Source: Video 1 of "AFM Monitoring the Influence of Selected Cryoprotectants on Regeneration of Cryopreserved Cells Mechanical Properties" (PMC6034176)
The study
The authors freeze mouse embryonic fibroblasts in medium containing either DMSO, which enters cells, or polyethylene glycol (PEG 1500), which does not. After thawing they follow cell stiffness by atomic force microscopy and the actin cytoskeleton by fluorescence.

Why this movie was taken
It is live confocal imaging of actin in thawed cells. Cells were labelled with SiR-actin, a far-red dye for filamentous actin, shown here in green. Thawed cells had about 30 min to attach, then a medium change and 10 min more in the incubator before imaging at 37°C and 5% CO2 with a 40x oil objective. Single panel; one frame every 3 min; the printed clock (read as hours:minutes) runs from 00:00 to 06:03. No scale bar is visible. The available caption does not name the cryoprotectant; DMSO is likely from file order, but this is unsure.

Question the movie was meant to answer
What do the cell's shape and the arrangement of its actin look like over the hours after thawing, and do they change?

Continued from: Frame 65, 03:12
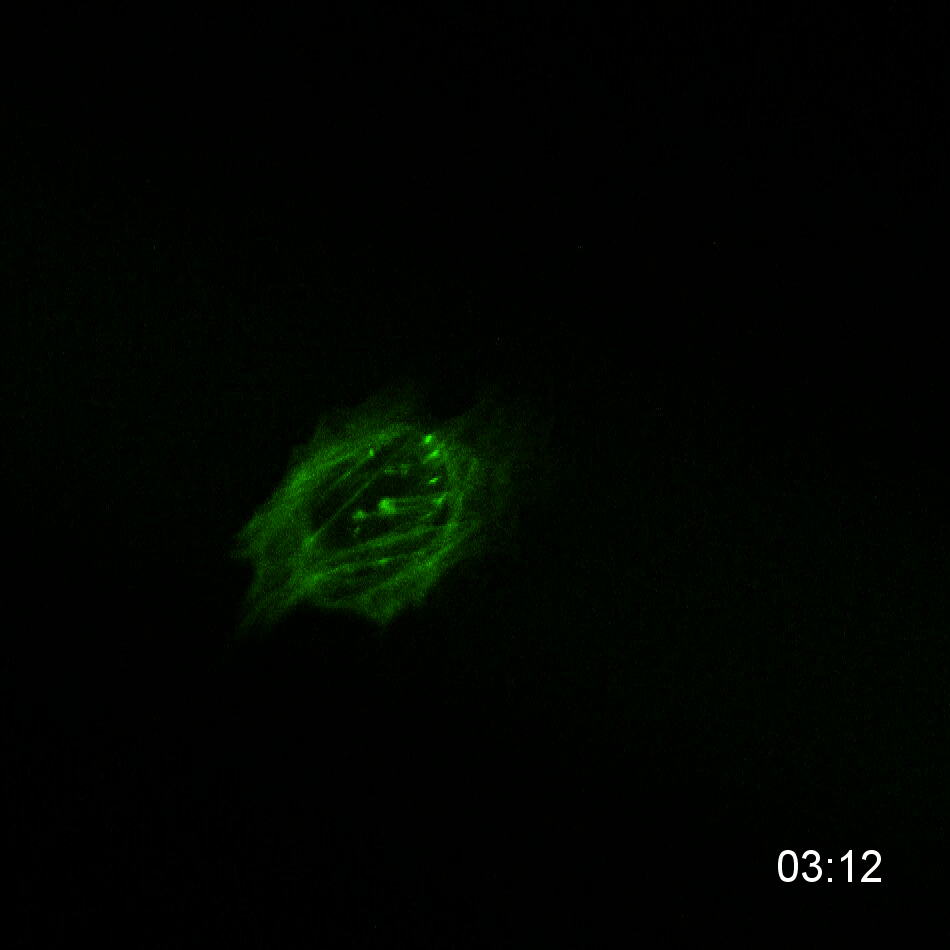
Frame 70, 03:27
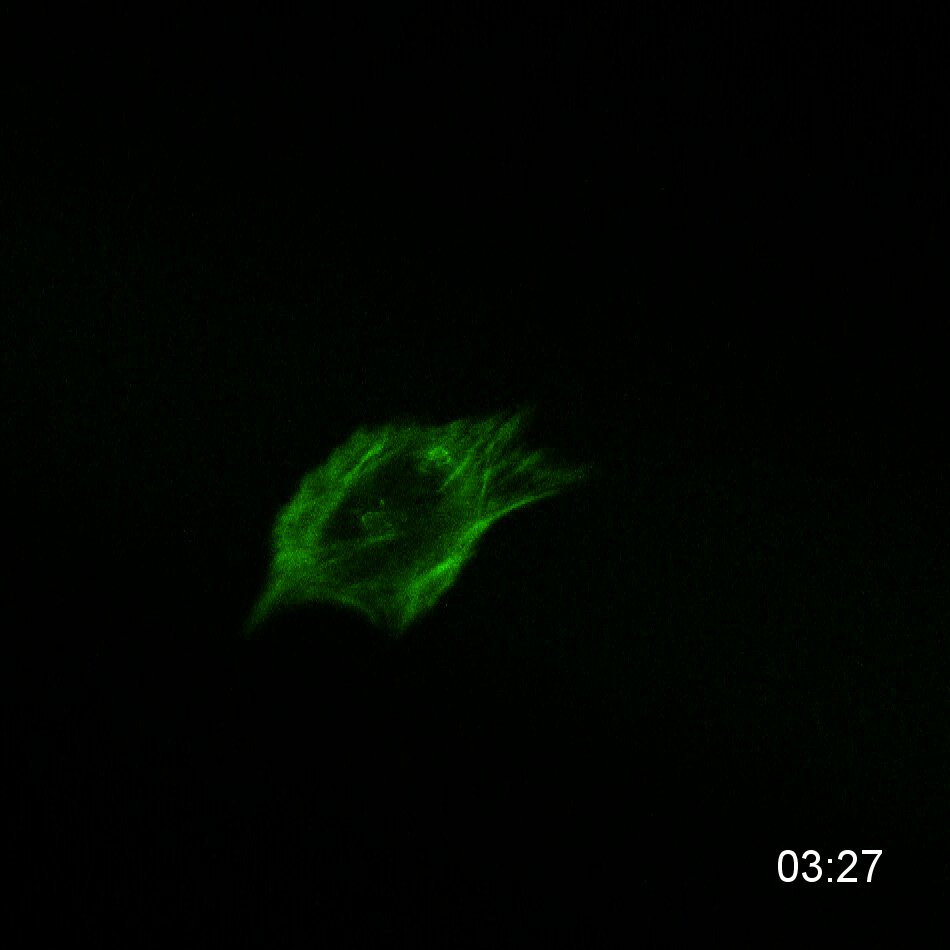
The fibroblast turns its all-round spreading back into polarity, but in the reverse direction: the ragged lamella on its former rear becomes the new front. That lamella sends faint actin farther out by 03:15 and then holds its reach, while the original fan draws back, its flank condensing into a thick, bright band by 03:18 and one of its spiky corners persisting as a thin process.

The new fan then hardens: from 03:18 to 03:21 its diffuse actin resolves into radial bundles ending in spikes, and by 03:27 a strong concave bundle lines one side. In fibroblasts generally, such bundles grow from maturing adhesions, so the new front is probably gaining traction. Between it and the persisting process, a small point becomes a thin spike at 03:15 and a broad corner by 03:21; the edge between spike and process is pulled into a concave arc.

Most bundles over the probable nuclear region fade, and the bright foci disperse into small ring-like tangles. This fits continued disassembly of the central array, with load shifting to the edges, although a focal shift could contribute. The rings reopen the possibility of actin around vesicles.

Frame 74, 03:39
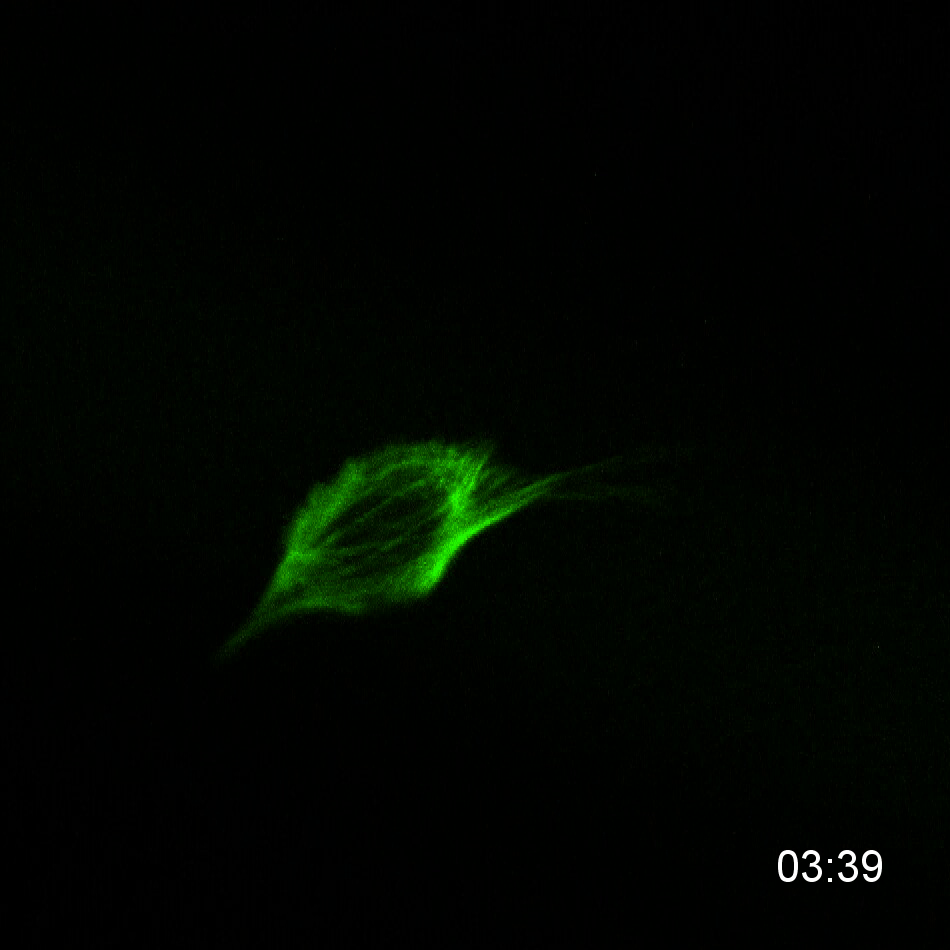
The fibroblast gathers its traction onto one axis, stretching into a spindle with long processes at both ends. The process opposite the fan lengthens first, sending a faint tip outward from 03:30. The neighbouring corner draws in, mostly after 03:30, leaving condensed actin, and the concave arc between them flattens by 03:39, as expected when an anchor yields and cortical actin contracts.

The fan narrows as its spikes shorten on the side away from the concave bundle, so the 03:27 note overstated its traction; probably only adhesions near that bundle hold. Beyond that surviving part, faint fibres appear at 03:36 and form a long, split process by 03:39. This rapid extension suggests fresh protrusion, though a thin process entering focus could contribute.

The ring-like tangles fade by 03:36 as fine parallel fibres reappear across the probable nuclear region, roughly along the new axis. Tension between the poles may be rebuilding the central array, although a focal shift remains possible. Foci at the fan's base give way to a bright band where bundles meet, again favouring bundle nodes there.

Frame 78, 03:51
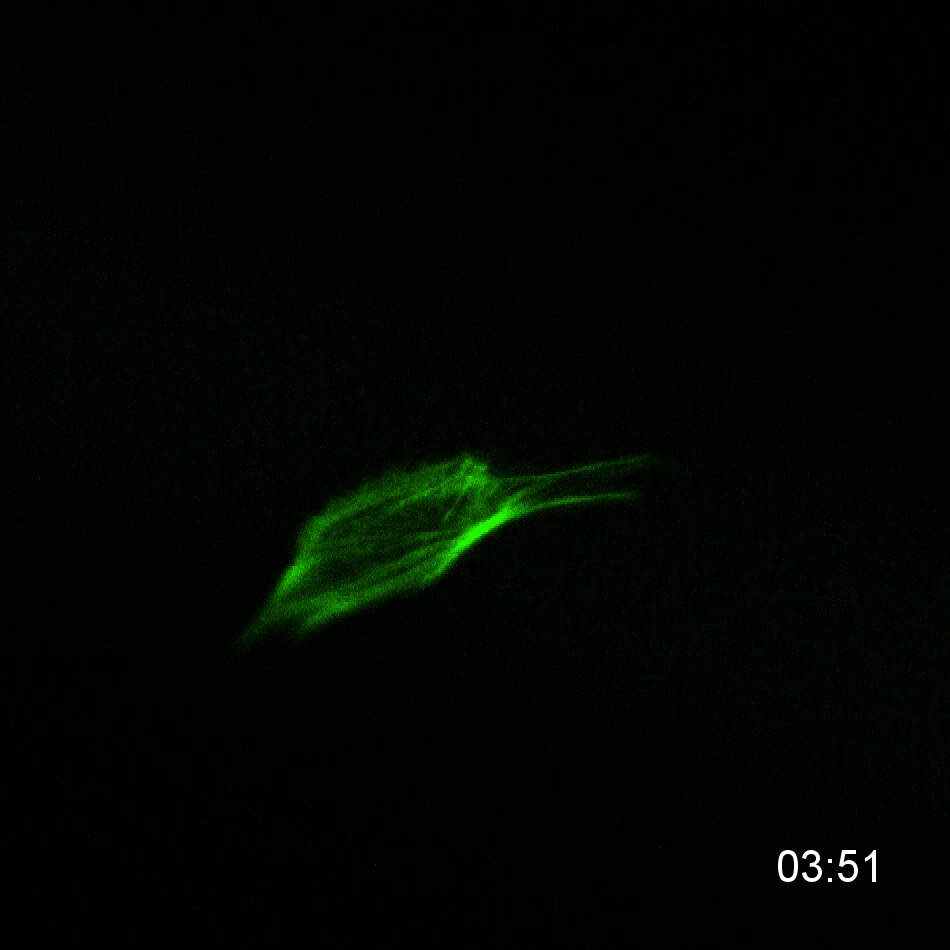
The fibroblast consolidates its spindle by drawing its flanks inward and shifting actin from transverse bundles to ones running pole to pole. The forked process gains little length after 03:42 and pulls back slightly by 03:51, while its diffuse fibres sharpen into two distinct prongs. This suggests a switch from protrusion to bundling under load, although a focal shift could sharpen them too. The remaining fan spikes beside it are lost.

The opposite pole is nearly stationary but gains a second short process from 03:45. New parallel bundles then link this end to the bright band at the fork's base, supporting the 03:39 idea that tension between the poles rebuilds the array. As the lower flank straightens, its bright corner merges into that band.

The transverse bundle at the fan's base shortens toward the upper corner and frays into foci by 03:51. Probably its lower end lost support, so myosin compacted what remained.

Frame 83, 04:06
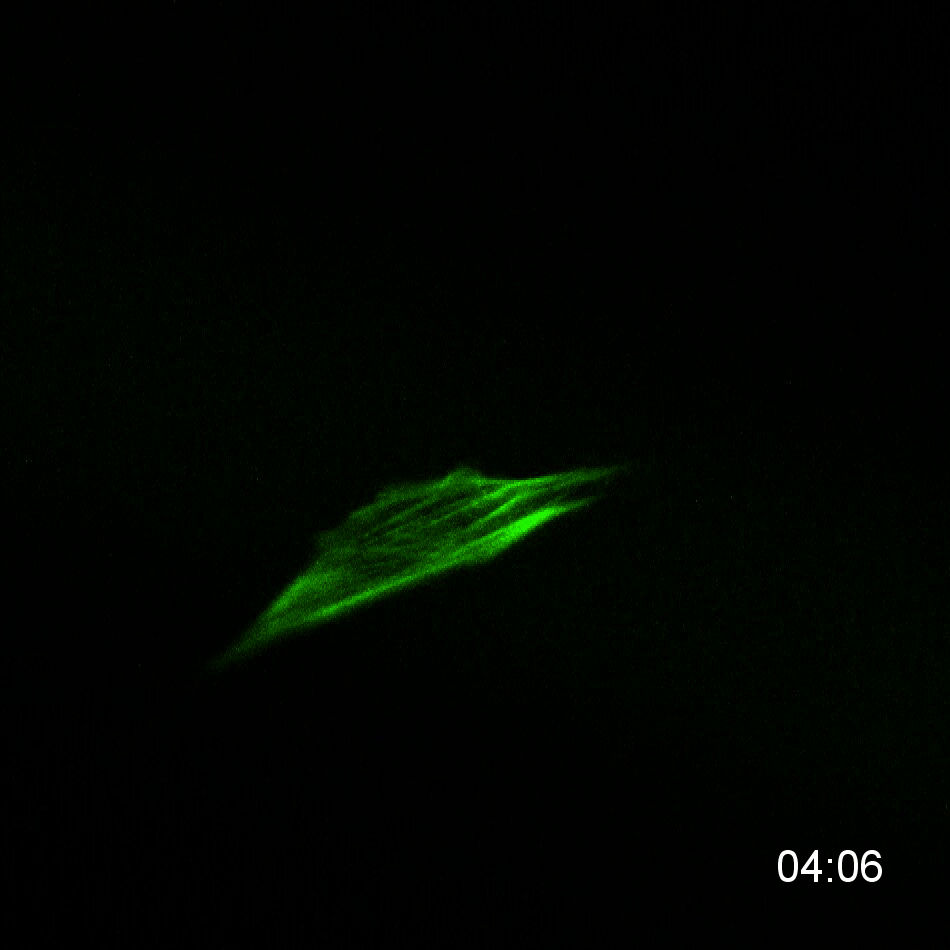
The fibroblast now aligns almost all its actin along one axis, completing the shift begun at 03:51. The frayed transverse foci at the upper corner shrink as parallel bundles extend from the fork back through the body, obscuring the dim oval. This suggests that filaments were recruited or realigned under pole-to-pole tension, although a focal shift could also reveal new fibres.

The bright band at the fork's base splits into several strands by 03:57, then condenses again farther out, at the base of the lower prong. A small, faint protrusion beside it appears at 03:54 and is drawn into the flank by about 04:00. The lower flank becomes a nearly continuous straight bundle, absorbing the second short process at the opposite pole.

That pole lengthens slightly while both prongs shorten, the lower one more, and their bases thicken. Total length hardly changes, so the spindle is narrowing and tightening rather than clearly migrating; probably the fork's tips are slipping slowly under myosin pull.

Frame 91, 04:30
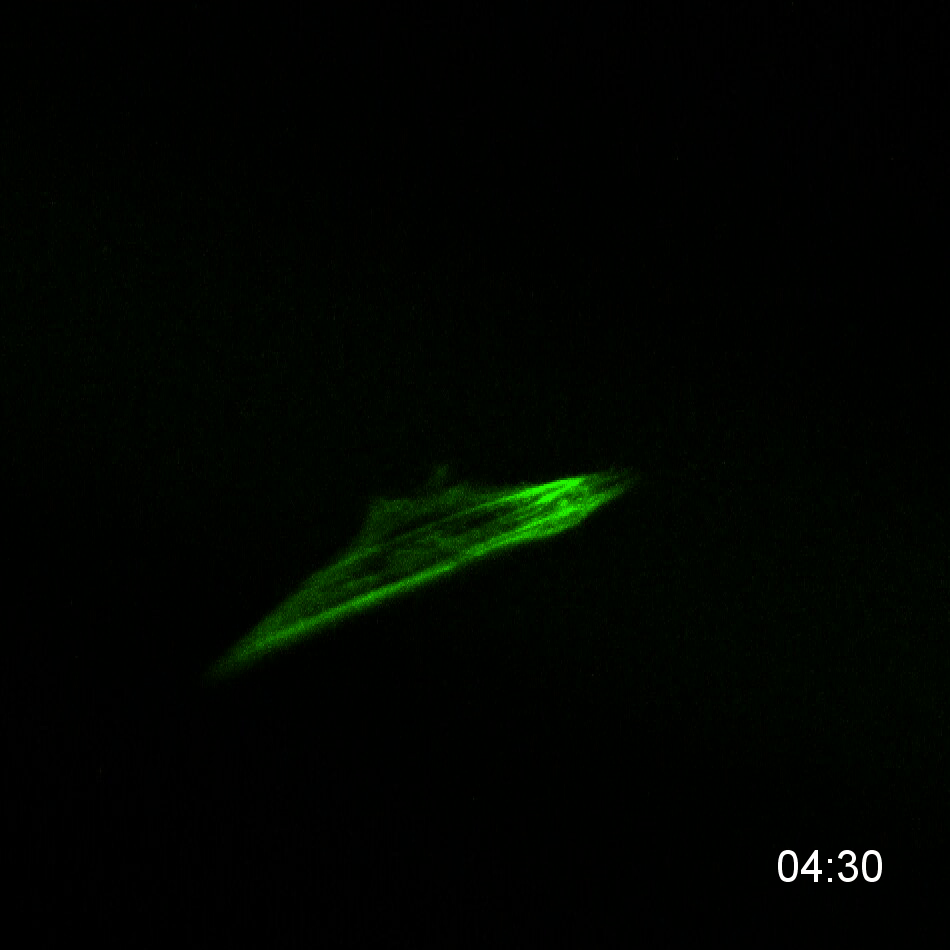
The fibroblast merges its fork into a single pole while roughly keeping the spindle's length, so load now runs between two main ends. The lower prong shortens and blunts by 04:15, and the gap beside it closes by about 04:21. The upper tip, after giving ground until 04:06, sends a faint extension back out by 04:15, roughly holds until 04:27, then edges inward again at 04:30. This suggests renewed attachment at the upper prong rather than one fixed anchor. The brightest bundles shift from the lower prong's base to the upper one's; probably a weakening adhesion passed its load to the neighbour, with myosin drawing the bundles together.

The straight lower-flank bundle persists, but several oblique fibres over the probable nuclear region fade, leaving a dim, elongated area with short streaks. On the opposite flank, a thin arc sharpens by about 04:24 to 04:27 inside the cell margin. Faint actin outside it forms a ragged corner, with a short spike appearing at 04:30. The outer margin has barely advanced, so the arc has probably moved inward and left a thin lamella, where the spike may be a first new protrusion.

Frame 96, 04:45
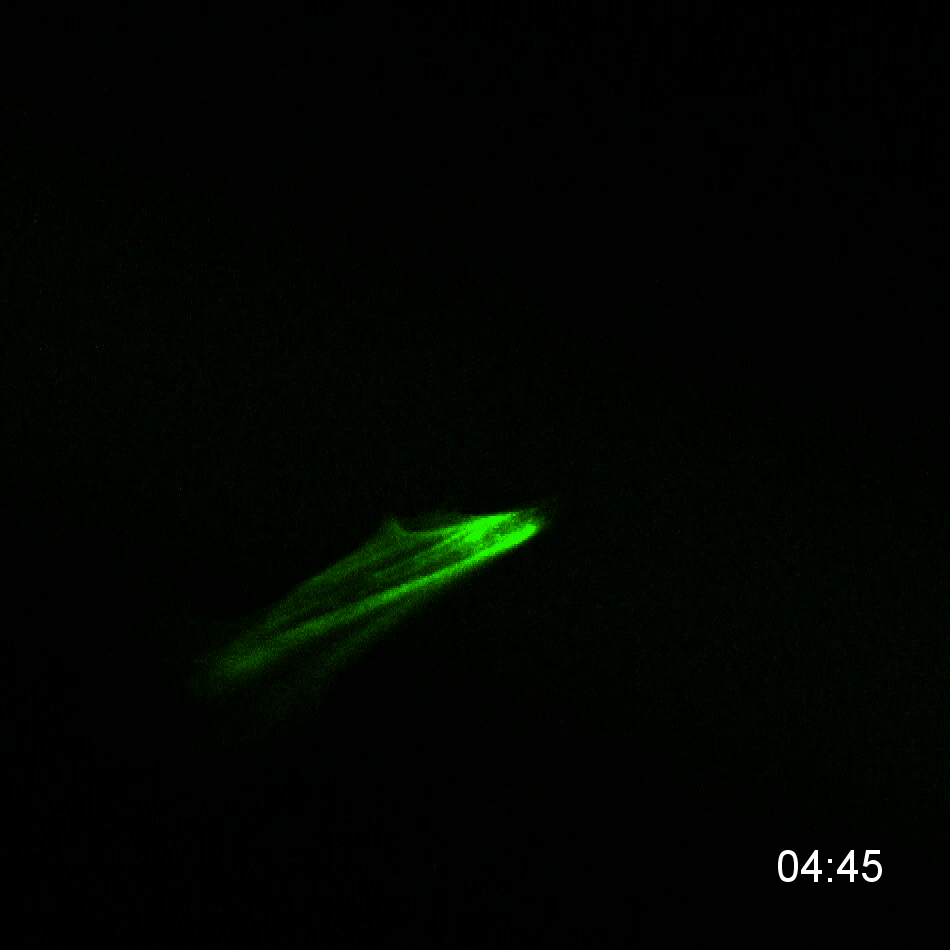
The fibroblast turns its symmetric spindle into a polarised cell: the merged fork pole becomes a contracting rear, while the opposite pole starts to spread. The fork pole draws in gradually at first, and by 04:39 to 04:42 its bundles end in a bright, blunt cap with only a faint tip beyond. It then retracts faster by 04:45. Slow slipping followed by a larger release is likely, with myosin compacting actin behind the failing adhesions, though neither is labelled.

The opposite pole edges outward and dims from 04:36. Faint actin appears beside it at 04:42 and widens into a fan by 04:45, probably a thin lamella, although defocus could blur it. The fan therefore starts before the largest rear retraction but after the rear had begun slipping at about 04:30. A gradual loss of rear grip could have helped to start it; the final release only followed.

The flank spike shrinks to a trace by 04:39, so the possible protrusion noted at 04:30 failed. The neighbouring corner persists and sharpens as the edge toward the rear becomes concave, suggesting that it still holds.

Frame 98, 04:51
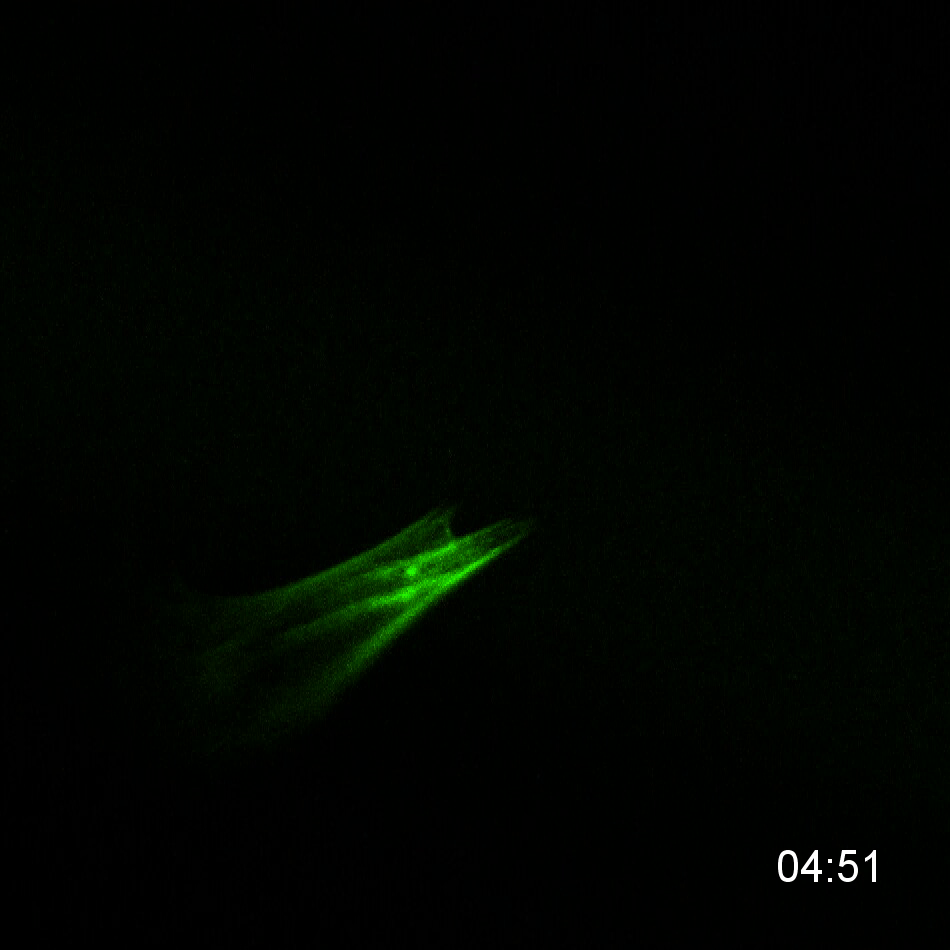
The fibroblast widens its spreading pole while unloading its contractile rear. The fan broadens on both sides without yet gaining SiR-actin signal, and its margins become concave where they meet the body, which is consistent with a thin lamella held at its outer edges. The long bundle inside it fades toward the front, while a new one strengthens along the advancing lower flank. Myosin is probably shifting tension onto newer attachments, although the general dimming could include a focus change.

At the rear, the bright cap breaks up: by 04:48 dense actin has moved inward, leaving a faint tip that draws in only slightly by 04:51. Adhesion at the tip therefore probably slips rather than fails outright, while bundles behind it shorten or disassemble; a bright focus appears where they converge.

The neighbouring corner was not held, contrary to the 04:45 note: by 04:48 a corner lies closer to the rear, where faint actin already bordered the concave edge, and it then stays put. Probably an attachment there took over the load.

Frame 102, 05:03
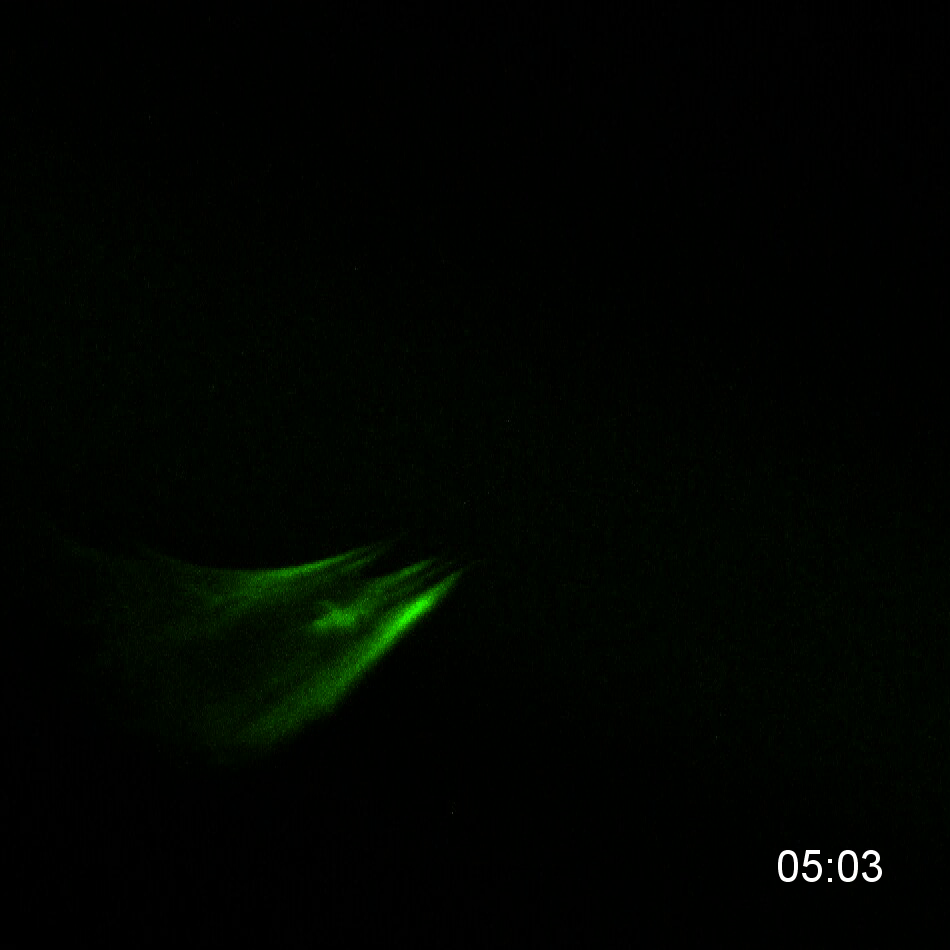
The fibroblast now migrates, its rear following as its fan spreads forward: the centre of its actin moves by about a fifth of the cell's length in 12 minutes, continuing a displacement that began near 04:42. The fan's dim margin advances and gains actin, and by 05:03 a faint horn extends from its upper side. The rear moves forward almost continuously, with its largest step after 05:00, and the corner beside it, which had held until 04:51, now moves too. Both probably slide on weakening adhesions under myosin pull, though neither adhesions nor myosin are labelled.

As the rear advances, the short arc linking corner and tip disappears by 04:57, leaving separate tapering bundles. The central bundles shorten into several foci that merge into one patch by 04:57, which travels forward with the rear, as expected for a collapsing contractile node. Long inner fibres fade while the two flank bundles strengthen, the lower one brightest near the rear, suggesting that load now runs along the edges. A focal shift could contribute to the central fading.

